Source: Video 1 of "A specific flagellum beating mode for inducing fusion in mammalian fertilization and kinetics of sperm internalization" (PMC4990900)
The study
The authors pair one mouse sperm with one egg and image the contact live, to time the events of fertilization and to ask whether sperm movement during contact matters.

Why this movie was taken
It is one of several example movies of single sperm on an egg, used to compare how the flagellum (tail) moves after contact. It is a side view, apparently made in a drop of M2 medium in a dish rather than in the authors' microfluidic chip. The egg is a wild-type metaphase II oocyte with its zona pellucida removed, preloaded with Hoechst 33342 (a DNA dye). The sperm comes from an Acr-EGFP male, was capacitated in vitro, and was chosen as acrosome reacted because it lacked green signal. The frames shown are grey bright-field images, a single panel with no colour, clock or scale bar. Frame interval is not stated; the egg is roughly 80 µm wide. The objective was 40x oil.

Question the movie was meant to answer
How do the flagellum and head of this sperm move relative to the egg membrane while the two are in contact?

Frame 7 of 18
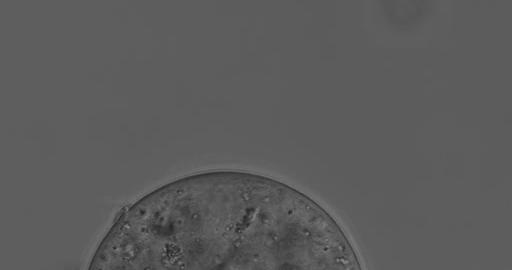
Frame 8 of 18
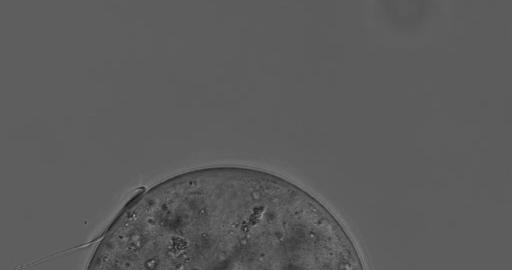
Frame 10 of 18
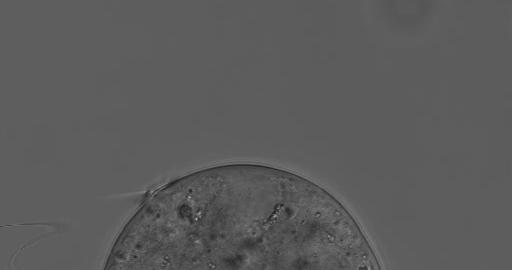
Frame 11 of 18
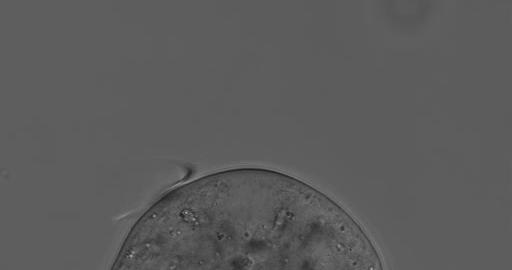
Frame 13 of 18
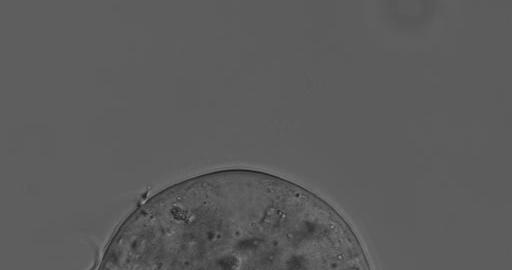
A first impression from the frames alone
Rolling may bring the metaphase II spindle region and its bare cortex into view near the sperm. Seen: in frames 10-13 a smooth zone with few granules, roughly 17-25 µm wide, lies beneath the egg's top between two granule clusters, and the membrane above it looks darker. A smooth area is already hinted at earlier. Known: the mouse MII spindle excludes organelles and lies beneath an actin-rich cap poor in microvilli, where sperm seldom fuse. Inference: this zone could be the spindle region. The contact is about 40 degrees away by a rough chord estimate, so it might lie near the cap border, where poor microvillar support would offer another explanation for motion without visible fusion. The smooth zone may instead be a chance organelle-poor area or a focus effect.

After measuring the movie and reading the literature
Egg probably turns its smooth cap into view
In 3 of 13 distinct frames of one mouse egg a smooth, dark-edged, bulging patch appears that probably lies over the egg's own chromosomes, where sperm cannot fuse, but no stain confirms it and nothing shows that it explains why this sperm failed to fuse.

The test that would settle this, Hoechst or an actin label on this egg, is not in the file, so what follows is an identification by shape and texture in one egg.

A mouse egg waiting to be fertilized is not the same all over. Its chromosomes lie under one side, where the membrane lacks microvilli and is poor in the proteins sperm need (PMC10450504; PMC3690527). The first reader thought this side comes into view in Video 1 and might explain why the sperm swivels without fusing.

The observation holds. From frame 4, and most clearly in frames 10-13, a patch under the egg's top loses granules: fine-grain contrast falls to 0.31-0.38 of the frame median, against 0.65-0.74 in frames 1-3. In 3 of 13 distinct frames (11-13) the membrane above it is also darker (37-40 against 54-60 in frames 1-9, with the right flank at 65-69 throughout) and the outline tighter (radius 31.5-36.4 against 39-42 µm in frames 5-10). The granule pattern turns in the plane until frame 9, then is partly replaced, as out-of-plane turning would do. Frames 14-18 are a replay.

Some measurements go the other way. Frame 10 is smooth but not more curved. Bulge height is about 1 µm in frames 11-12 but not distinct in frame 13. Two short windows elsewhere are nearly as curved. Flank halo and sharpness drift slightly, so some refocusing is likely. The two other side-view eggs show no equally smooth zone (lowest ratios 0.73 and 0.61).

Smooth, dark-edged and convex is how the source Methods and Fig. 4 describe the amicrovillar cap. I put that identity at about 70%, with a chance granule-poor area next.

The proposed consequence is untested and not supported. The contact, read by eye, is 15-23 µm outside the smooth zone, or perhaps 7-15 µm from the end of the dark membrane. The authors placed the cap opposite the sperm in their chip, and group 1 sperm still failed, 0 of 3. That is few, but it shows cap proximity is not needed for failure. Their own account, that head rotation keeps the fusing region moving, covers both settings; I did not test it. A contribution in this pair remains possible (about 7%).

Turning of eggs by sperm is known (PMC5335560), and the source says off-chip eggs move erratically. This is a probable sighting of a known structure. Plotting beating mode and fusion against distance from the egg's Hoechst-stained chromosomes would settle what is left.

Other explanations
(1) Chance organelle-poor area, about 17%: fits smoothness alone; does not predict dark membrane and tighter curvature at the same angle, but those coincide in only 3 frames. Video 3's egg has mild dips to 0.61-0.78. (2) Focus change as the main cause, about 9%: the right-flank halo and sharpness do drift somewhat, and a z shift alone could change the granules; against it, right-flank membrane darkness is constant while the zone's falls by about 18 grey levels and the outline changes shape. (3) Swelling or early polar-body-type protrusion, about 3%: Fig. S1A shows a bulge in a fertilized egg at 2 h; this pair is classed as unable to fertilize. (4) Compression or display artefact, about 1%: block structure is visible but does not explain the one-sided dark edge. For the non-fusion itself: the authors' explanation, that head rotation keeps the fusing equatorial region moving, is favoured because it also covers the chip; I did not test it.

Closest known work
Nearest: PMC4990900 (source, opened): describes the cap, its convex shape and no fusion there; differs in not pointing it out in Video 1. PMC10450504 (opened, passages): microvilli-free region covers the meiotic spindle in MII mouse eggs, CD9 absent and JUNO low there; labelled eggs, no beating sperm. PMC3690527 (opened, passages): cortex over the spindle loses microvilli, has a thick actin cap and almost threefold higher tension; no sperm. PMC5335560 (opened, passages): eggs turned by sperm bound to the zona; also cites zona-free hamster eggs; no cap position. PMC12894720 (opened, passages): erratic beating with tangential head rotation fails to fuse; the passages returned do not mention cap distance. PMC11133223 (search only): stain-free enucleation. Left as new: only the tentative location of the cap in this one movie; no new biology.

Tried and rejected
Whole-egg circle fits were loose (radius 132-148 px) and the first texture script crashed at frame 6; both replaced by traced contours. Curvature near 270 deg in frames 1-3 is unreliable because sperm and tail lie on the outline. Bulge height did not separate frame 13 from earlier frames, so it is not used as evidence alone. My earlier wording that the flank was unchanged, ruling out focus, was too strong: halo and sharpness drift slightly, so identity was lowered from 80% to 70%. Contact angle and the extent of dark membrane were read by eye. Videos 2 and 3 differ in optics, so their absence of the zone is loose evidence. PMC7542019 gave no match for spindle visibility. No turning rate, because no frame interval is given.

